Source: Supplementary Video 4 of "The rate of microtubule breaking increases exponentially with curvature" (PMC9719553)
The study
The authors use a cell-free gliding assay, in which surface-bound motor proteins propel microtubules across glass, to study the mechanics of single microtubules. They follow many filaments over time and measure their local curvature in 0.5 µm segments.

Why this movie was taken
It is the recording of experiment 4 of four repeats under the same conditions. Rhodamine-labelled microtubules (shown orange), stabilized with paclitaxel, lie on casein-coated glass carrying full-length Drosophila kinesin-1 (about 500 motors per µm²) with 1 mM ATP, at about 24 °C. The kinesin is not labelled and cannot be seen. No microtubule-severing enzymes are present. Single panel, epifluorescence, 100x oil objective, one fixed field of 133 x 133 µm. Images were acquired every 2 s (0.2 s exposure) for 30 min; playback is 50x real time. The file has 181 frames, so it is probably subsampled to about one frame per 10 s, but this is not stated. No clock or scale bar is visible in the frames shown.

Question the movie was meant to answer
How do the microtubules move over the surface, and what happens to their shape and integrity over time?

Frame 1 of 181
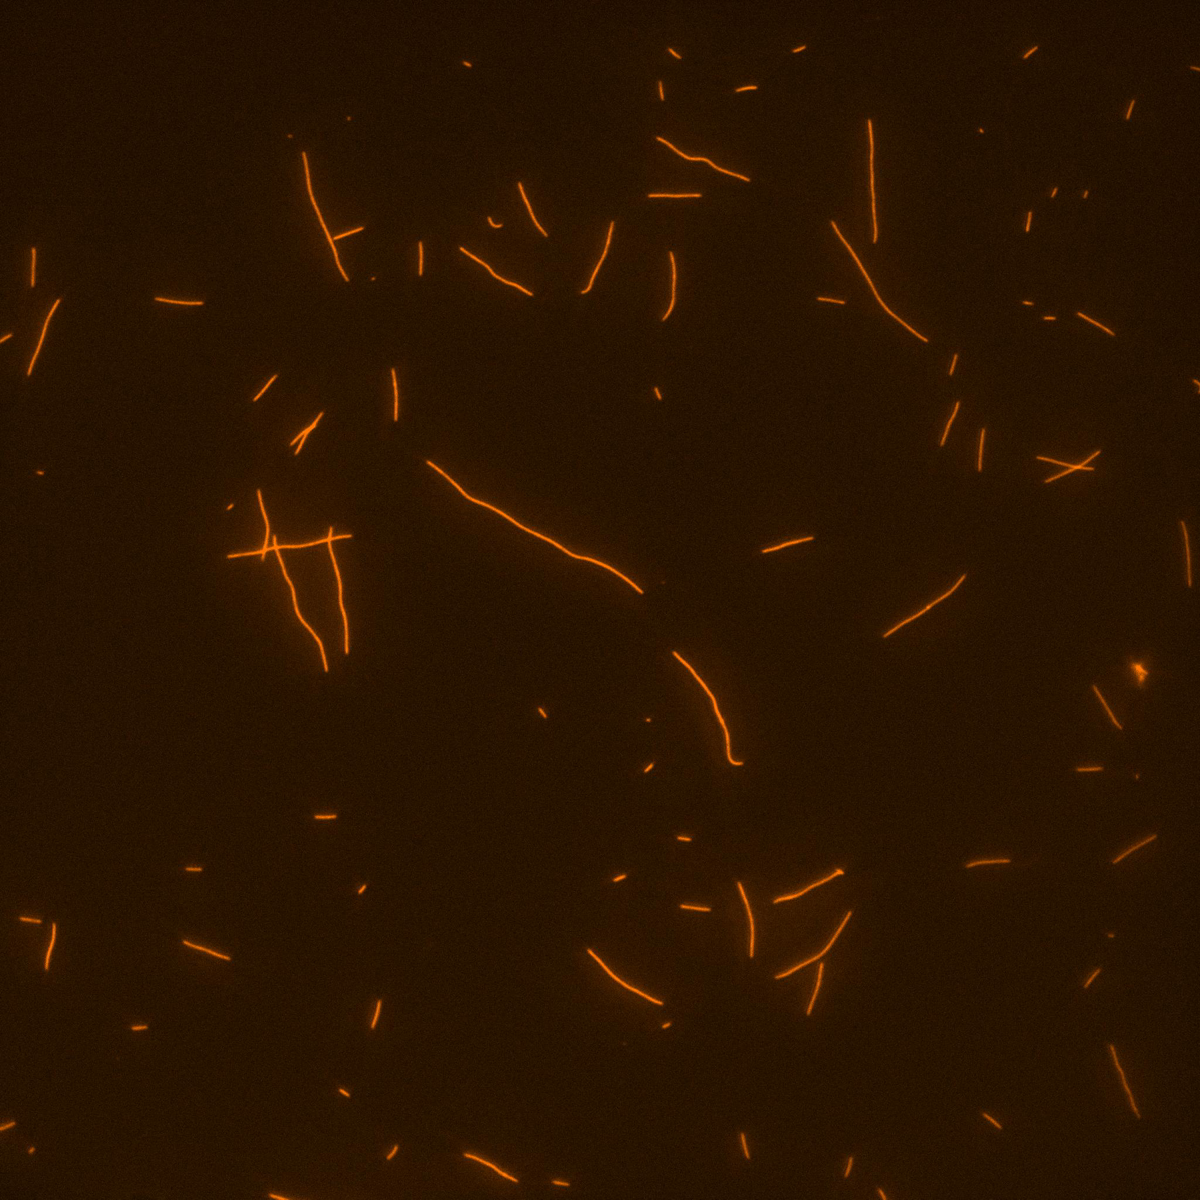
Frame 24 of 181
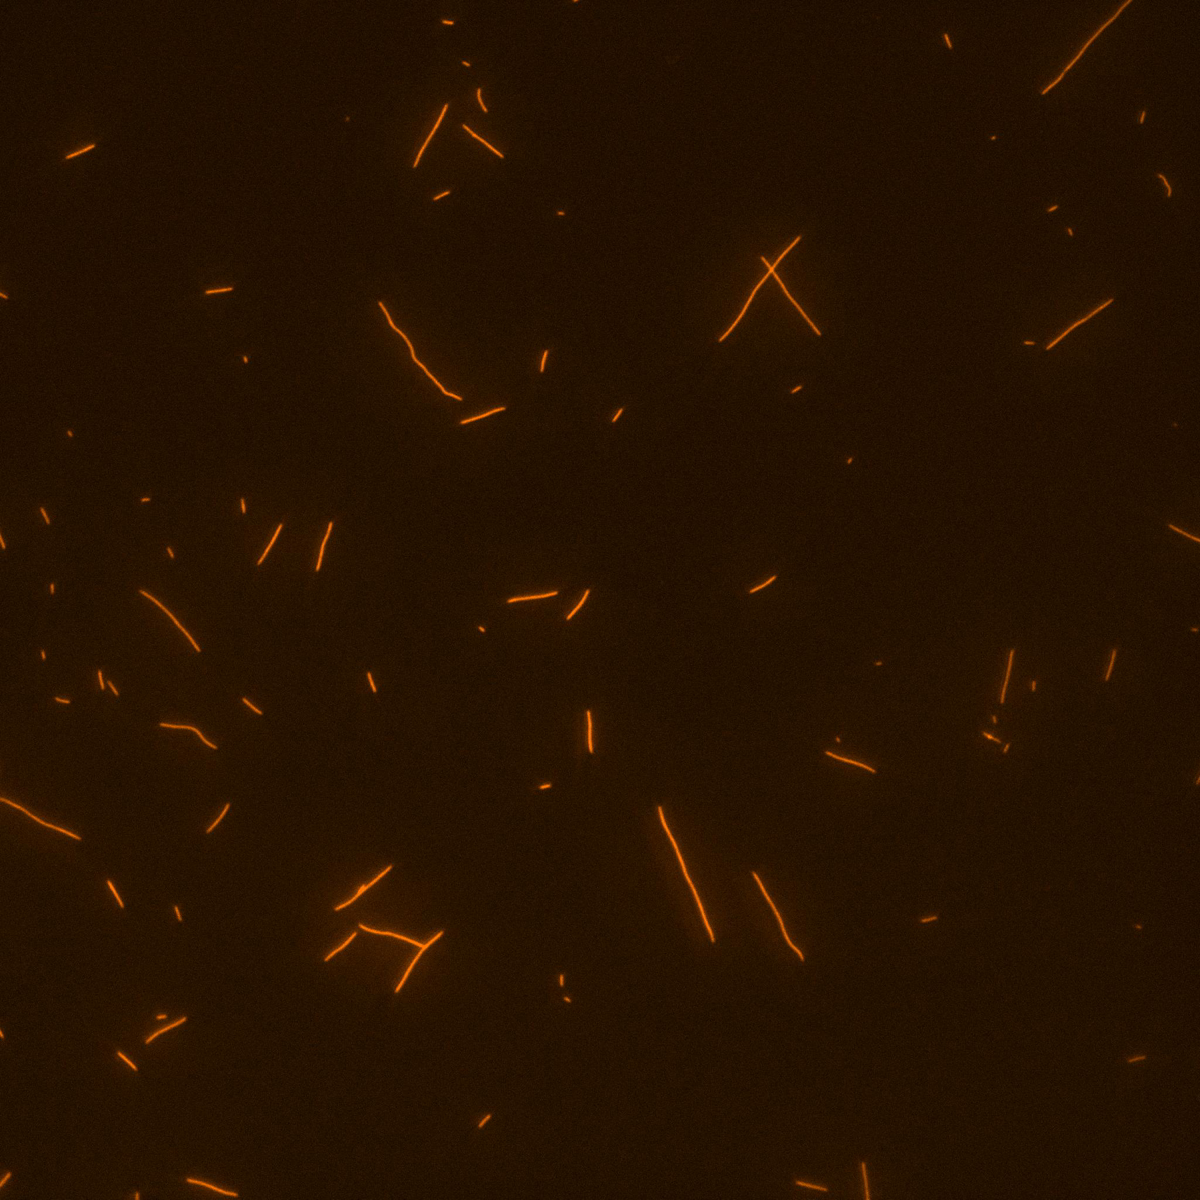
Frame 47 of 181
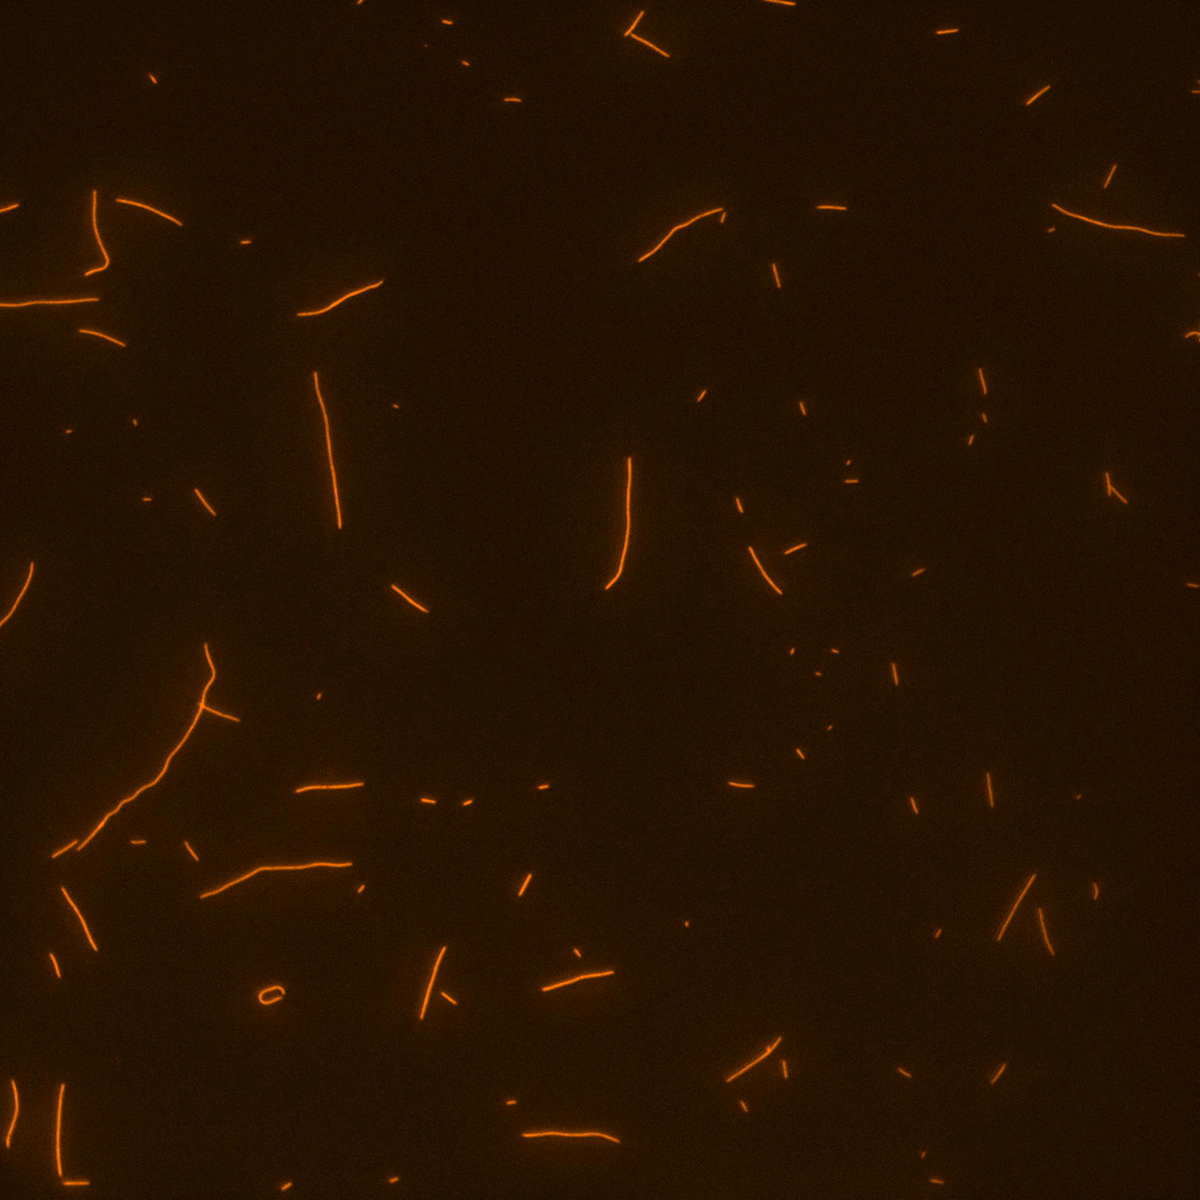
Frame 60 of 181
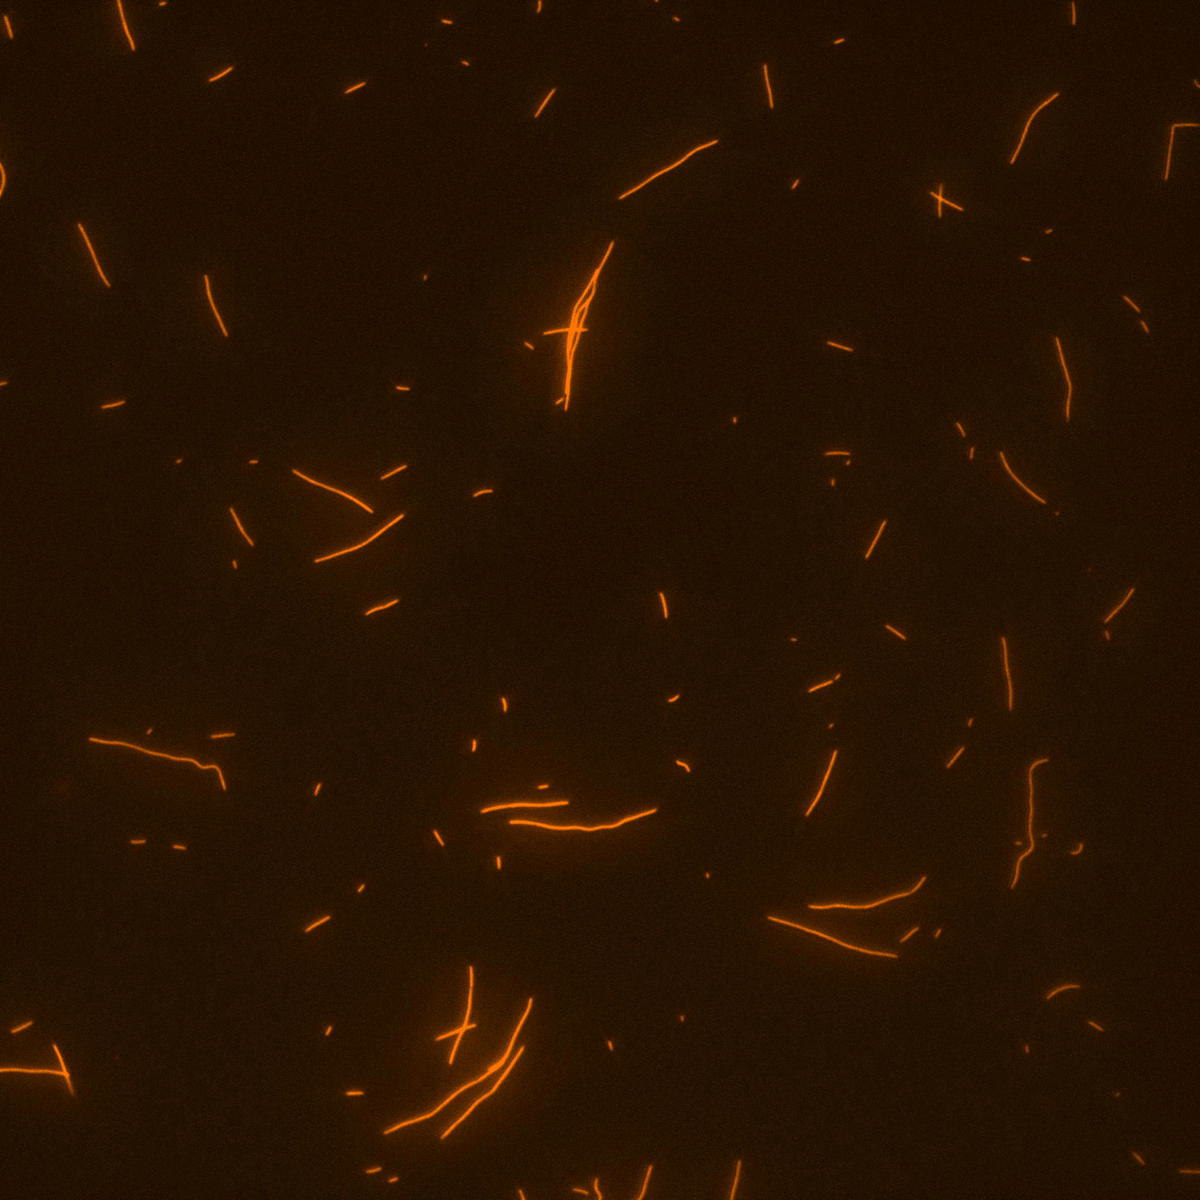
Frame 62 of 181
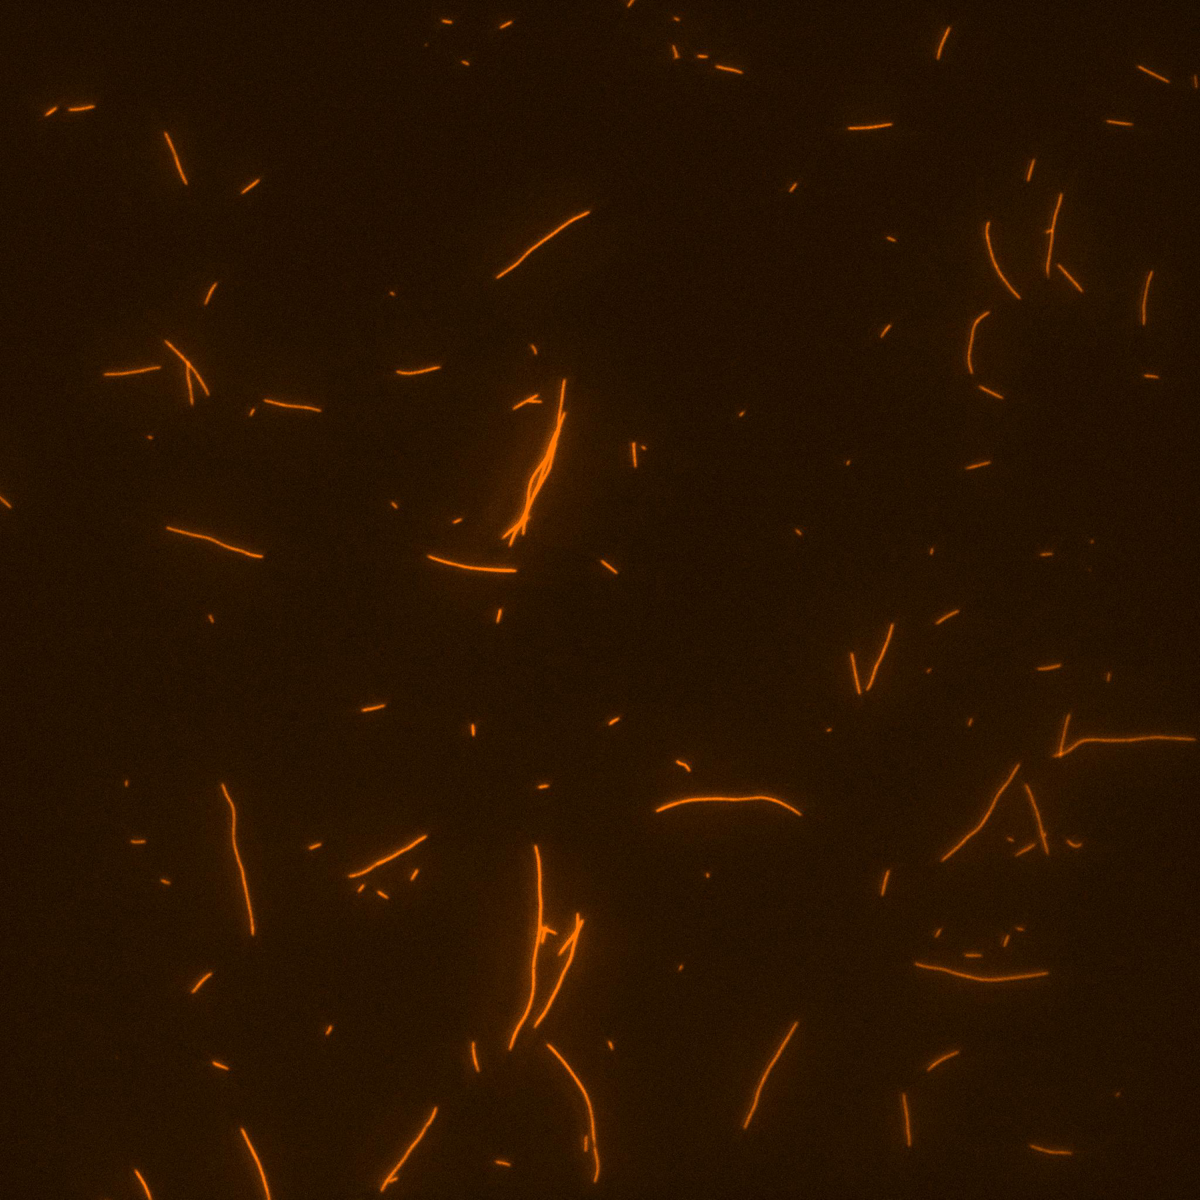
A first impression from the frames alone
Pieces multiply and shorten while total polymer falls. The notes count about 97 pieces per field in the first 3 min and 142 in the last 3 min. Those under 2 µm rise from about 40 to 92, and summed length falls by about 15%. The sheets agree: late frames (155-181) are peppered with short pieces, early ones (1-31) are not. More pieces from no more polymer fits fragmentation, and the three repeats show the same trend. The falling total also needs a loss process: release of short pieces held by few motors, end loss after breaking, or dim pieces dropping below detection.

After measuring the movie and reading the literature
Gliding microtubules break; short fragments stall and accumulate
Over 30 minutes of kinesin-driven gliding, long microtubules give way to a growing number of short pieces in all four recordings, and about half to two thirds of the added short pieces are stationary rather than gliding; a minority first appear where a longer filament had just been lying.

No ATP-free, low-motor or unilluminated movie exists in this set, so what follows describes four repeats of one condition and cannot prove that motors cause it.

The first reader's observation holds. In Video 4 pieces per field rise from about 96 to 139, pieces under 2 um double, and filaments of 5 um or more fall from 29 to 21. Three thresholds agree, and all four movies show both changes. The fall in total polymer is less general: three of four movies, with Video 1 flat.

Fragmentation explains this best. Long filaments are lost as short ones appear, and unbound filaments had been washed out. Short pieces that still glide keep increasing well past the 180 s a filament stays in view, in all four movies, though only narrowly better than a saturating curve in Video 4. This speaks against damage limited to the illuminated field, but does not exclude it; in Video 3 short pieces are denser at the centre late on.

The added detail is that many short pieces stand still. Of the extra pieces under 2 um, 57-67% are stationary after chance correction, or about 47-52% under a harsher control. Roughly a third to a half or more of pieces of 1-1.4 um are stationary, against 2-9% of those of 2-4 um, and their orientation hardly changes.

Where do they come from? Only partly known. Of 436 long-held interior pieces, 69 first appear where a longer filament lay 10 s before, against 18 expected; in 58 of the 69 the site had recently been empty. Images show pinned, curled filaments leaving a stub, and the paper's own plot puts most pinned breaks within 2 um of the tip. The other 84% have no proven origin. That short pieces stall because too few motors can pull them off a dead one is inference, and gradual motor death may help, since the stationary fraction at fixed length rises in some bins of Videos 1 and 3.

Against a closed account: the paper scored 116 breaks, while fitted count increases total about 248. Its analysis omitted filaments under 3 um and gives two field sizes, so the gap may be bookkeeping, but landing could contribute. The route of polymer loss is undecided.

The paper describes single breaks and curvature, not this population change, and says it saw no degradation by motors. Breakage and shortening of gliding microtubules were already known. What remains is modest: in these movies, a count of short pieces mixes moving filaments with stalled ones.

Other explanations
1. Landing of short pieces from solution. Unbound filaments were washed out, and landing alone would not deplete filaments >=5 um. The orphan test was too weak to exclude it (chance matches 27-92 per movie). About 8% as main cause; possible contributor.

2. Photodamage in the illuminated field. For: fluorescent gliding filaments are known to photobreak (SI), and held pieces stay in view for minutes, so the short residence time does not apply to them. Against: mobile short pieces also rise beyond 180 s in 4 of 4, and short pieces are not clearly concentrated at the centre except in Video 3. About 8%.

3. Detection artefact. Three thresholds agree. Held pieces dim by 2-3% per min, which would hide pieces. Fewer crossings late may add a few. About 2%.

4. Growing motor death as the reason for stalling. Immobile fraction at fixed length is fairly steady in the main movie but rises in some bins elsewhere (Video 1, 0.7-1.0 um, 0.28 -> 0.66; Video 3, 0.3-0.7 um, 0.55 -> 0.78). About 35% as a contributor.

5. Polymer loss by end wear, detachment or field sampling: undecided. Video 1 shows none; Video 3 loses about 47% by slope.

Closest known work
Nearest opened: PMC5175155 (VanDelinder 2016, passages). It states that breakage of gliding taxol microtubules into two is commonly observed, attributed to photodamage or inactive kinesin, and that average length falls over time by wear (citing Dumont 2015, not opened). Same: fragmenting, shortening population. Left as new: the stationary share of the added short pieces, its length dependence, and stubs at pins.

PMC9719553 (source, opened): same movies; single breaks and their curvature, no population trend.

PMC7611741 (Triclin, passages): length over 15 min of gliding, including taxol microtubules; breaking and end loss in capped-GDP filaments. No short-piece census in the passages read.

PMC13159159 (2026, passages): kinesin buckling breaks anchored dynamic microtubules at high curvature. Different filaments and geometry.

Brunner 2004 (SI ref. S3) and Dumont 2015 are probably the closest population measurements and were not opened, so novelty is uncertain.

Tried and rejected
- One-call analysis of all movies timed out; repeated in parts.
- First chance control for immobility (same places 10 min away) also counts truly held pieces, so it was redone with displaced points. The share is 57-67% with the new control, about 47-52% with the old; both are given.
- First stub test (73 of 447 against 6, one control time) was too kind; redone with many control times (69 of 436 against 18.1).
- Residence-time argument on all pieces weakened because held pieces stay in view; repeated on mobile pieces only.
- Landing test by orphan pieces: too weak.
- Universal polymer loss: rejected, Video 1 flat.
- Break-count budget: left open, no Excel data.

